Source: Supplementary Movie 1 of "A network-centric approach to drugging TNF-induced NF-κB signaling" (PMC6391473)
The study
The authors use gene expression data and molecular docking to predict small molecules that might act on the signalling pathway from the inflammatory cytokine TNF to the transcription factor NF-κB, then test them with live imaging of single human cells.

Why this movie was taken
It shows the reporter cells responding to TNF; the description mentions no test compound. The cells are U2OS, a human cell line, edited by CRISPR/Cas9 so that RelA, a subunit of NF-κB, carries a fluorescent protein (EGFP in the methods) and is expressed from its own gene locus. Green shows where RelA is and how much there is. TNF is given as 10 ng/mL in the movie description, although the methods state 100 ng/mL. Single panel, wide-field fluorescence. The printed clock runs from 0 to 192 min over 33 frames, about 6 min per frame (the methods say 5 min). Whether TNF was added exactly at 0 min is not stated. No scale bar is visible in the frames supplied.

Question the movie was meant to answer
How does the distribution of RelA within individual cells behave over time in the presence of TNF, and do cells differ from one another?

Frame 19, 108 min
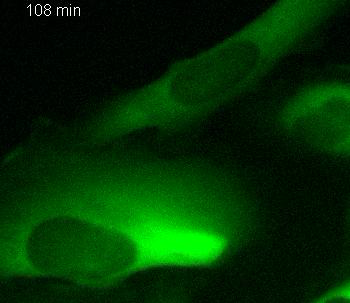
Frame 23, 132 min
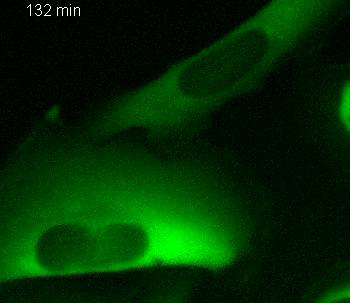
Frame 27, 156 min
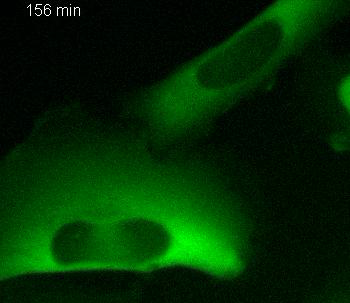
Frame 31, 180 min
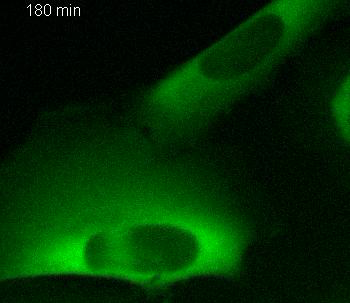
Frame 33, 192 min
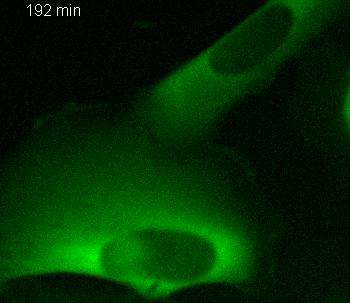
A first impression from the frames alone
The nucleus folds from its lamella-facing side as the cell turns fan-shaped, near the place where it had a shoulder at the start. Seen: at 0-6 min the nucleus has a shallow concavity on its lamella-facing side. At 78-108 min it is a smooth oval. At 114-120 min a dent returns on the same side, and by 132 min a bright band crosses the nucleus between two dark lobes. Over the same period the elongated cell becomes fan-shaped, with ruffles on one side and a smooth rear edge that the nucleus lies along. My notes favoured squeezing by actin along the lower edge, but the first dent is on the opposite side. Established: migrating cells can carry the centrosome and Golgi in a nuclear dent on the leading side, and cytoskeletal bundles can groove nuclei. Inference: repolarisation may bring the centrosome or a perinuclear bundle against a soft site in the lamina, so that RelA-containing cytoplasm fills the groove. The fold begins after RelA has left, so a late transcriptional effect on the cytoskeleton is possible, but one cell cannot show it.

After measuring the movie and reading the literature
A groove shifts along one moving nucleus
In one of two measured TNF-treated human cells, a groove-like bright band opened on the side of the nucleus facing the spreading front and then shifted along it, because the nucleus moved across the picture faster than the band did.

What cannot be tested comes first: depth, the identity of any pressing structure, dependence on TNF and frequency. There is one folding nucleus of two measured, one channel, and no untreated movie.

The observation itself holds. The large cell's nucleus is a smooth oval as RelA leaves and is dented again on its lamella side from about 114 min by eye. By 138-162 min the dent is 6-8 px deep, above the 2-5 px that the same contouring gives on the unfolded neighbour, and a band about as bright as nearby cytoplasm crosses the nucleus. The earlier onset and the shoulder at 0-6 min are visible but within contour noise. The nucleus narrows by about a fifth and lengthens by about an eighth, then partly recovers. The reader's timing is roughly right: the right tail retracts and the bright cell body becomes less elongated by 108 min, just before the dent.

Measurement adds that the band does not keep one place on the nucleus. Between 132 and 192 min both nuclear ends move right by about 65 px, the band by 25 px, so it passes from 0.59 to 0.23 of nuclear length. A small internal spot keeps its position until 168 min, though faint after 156 min, while the band shifts 24 px past it; later spot positions scatter and do not help. A weak site fixed in the lamina should have travelled with the nucleus.

The best account (about 55%, inference) is an external structure indenting a nucleus that moves relative to it. I cannot say which is anchored: the band, the cell's right end and the neighbour's nucleus all move right to some degree. No bundle continues from the band. A faint ridge near the lower margin precedes it, against a purely lamella-side start. A travelling buckle, nuclear rotation and uneven cytoplasm thickness remain possible, because low-aperture wide-field images give only a projection.

In the other movie, at least two of about six nuclei look notched or lobed within 70 min, so irregular nuclei are not special to this cell. No sweep is seen there.

The paper does not discuss nuclear shape, and its figure of this field stops at 90 min. The nearest paper opened shows actin cores that reversibly indent nuclei, and nuclei that occasionally move away from them; nuclear movement driven by dorsal actin cables is also known. What is left as new is one shifting band. I score it as a modest new case of a known kind. Confocal stacks of lamin, DNA, actin, tubulin and pericentrin in moving cells, with and without TNF, would decide.

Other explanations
1. Travelling buckle or wrinkle of a laterally squeezed nucleus (about 18%). For: narrowing by about 20%, lengthening by about 12%, partly reversed. Against: does not by itself explain the steady shift. Not excluded.
2. Nuclear roll or rotation carrying a fixed fold (about 10%). For: projection only; spot positions in frames 30-33 are not fixed. Against: spot keeps its place in frames 23-29; a roll about the long axis would not move a fold along it.
3. Uneven cytoplasm thickness without a real fold (about 10%). For: wide-field; late band merges with bright left cytoplasm. Against: outline dented 6-8 px at 138-162 min.
4. Fixed soft site in the lamina (about 5%). Against: the sweep.
5. Two nuclei or overlapping cell (under 2%). Against: one continuous outline before and after.
Modifiers: lower-edge actin squeeze may narrow the nucleus but the dent is on the upper edge. A faint ridge near the lower margin at 108-120 min (prominence 11-17) precedes the clear band and speaks somewhat against a purely lamella-side start. TNF effect: untested; the neighbour did not fold. Late G2/prophase invagination: not excluded without DNA; no rounding follows.

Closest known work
Nearest: PMC4377574 (opened), invadopodial actin cores indent nuclei 400-500 nm; dents vanish with the structure, and nuclei occasionally translocate away from it. Same: external structure, reversible dent, relative movement. Differs: small ventral pits, not a band across the nucleus.
PMC9120458 (opened): dorsal actin cables coupled by TAN lines move the nucleus. Same: nucleus and cytoskeleton during polarisation; no sweeping groove in the passages read.
PMC7262599 (opened): U2OS centrosomes mostly lie underneath the flat nucleus in G2 phase; no migrating groove in the passages read.
PMC10076026 (opened): nuclear edge invaginations on myosin inhibition, with perinuclear microtubule gathering.
PMC10338514 (opened): transient inward invaginations in late G2/prophase.
PMC5507932 (opened): actin and vimentin correlate with nuclear shape.
PMC5730574, PMC5527285, PMC5974301: search abstracts only.
Left as new: only the shift of the band along a whole nucleus, in one event.

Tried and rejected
Fixed soft site: weakened by the band moving relative to both nuclear ends. Stage drift cannot create the relative shift, since band and nucleus are compared within a frame, but it does prevent saying which of the two moves in the cell. Contours in frames 14, 15, 29 rejected; first contour script failed. Spot after frame 29 is unreliable. Movie 2 threshold segmentation unstable. My earlier wording 'nearly stationary structure' and 'heals behind it' was too strong and is withdrawn.

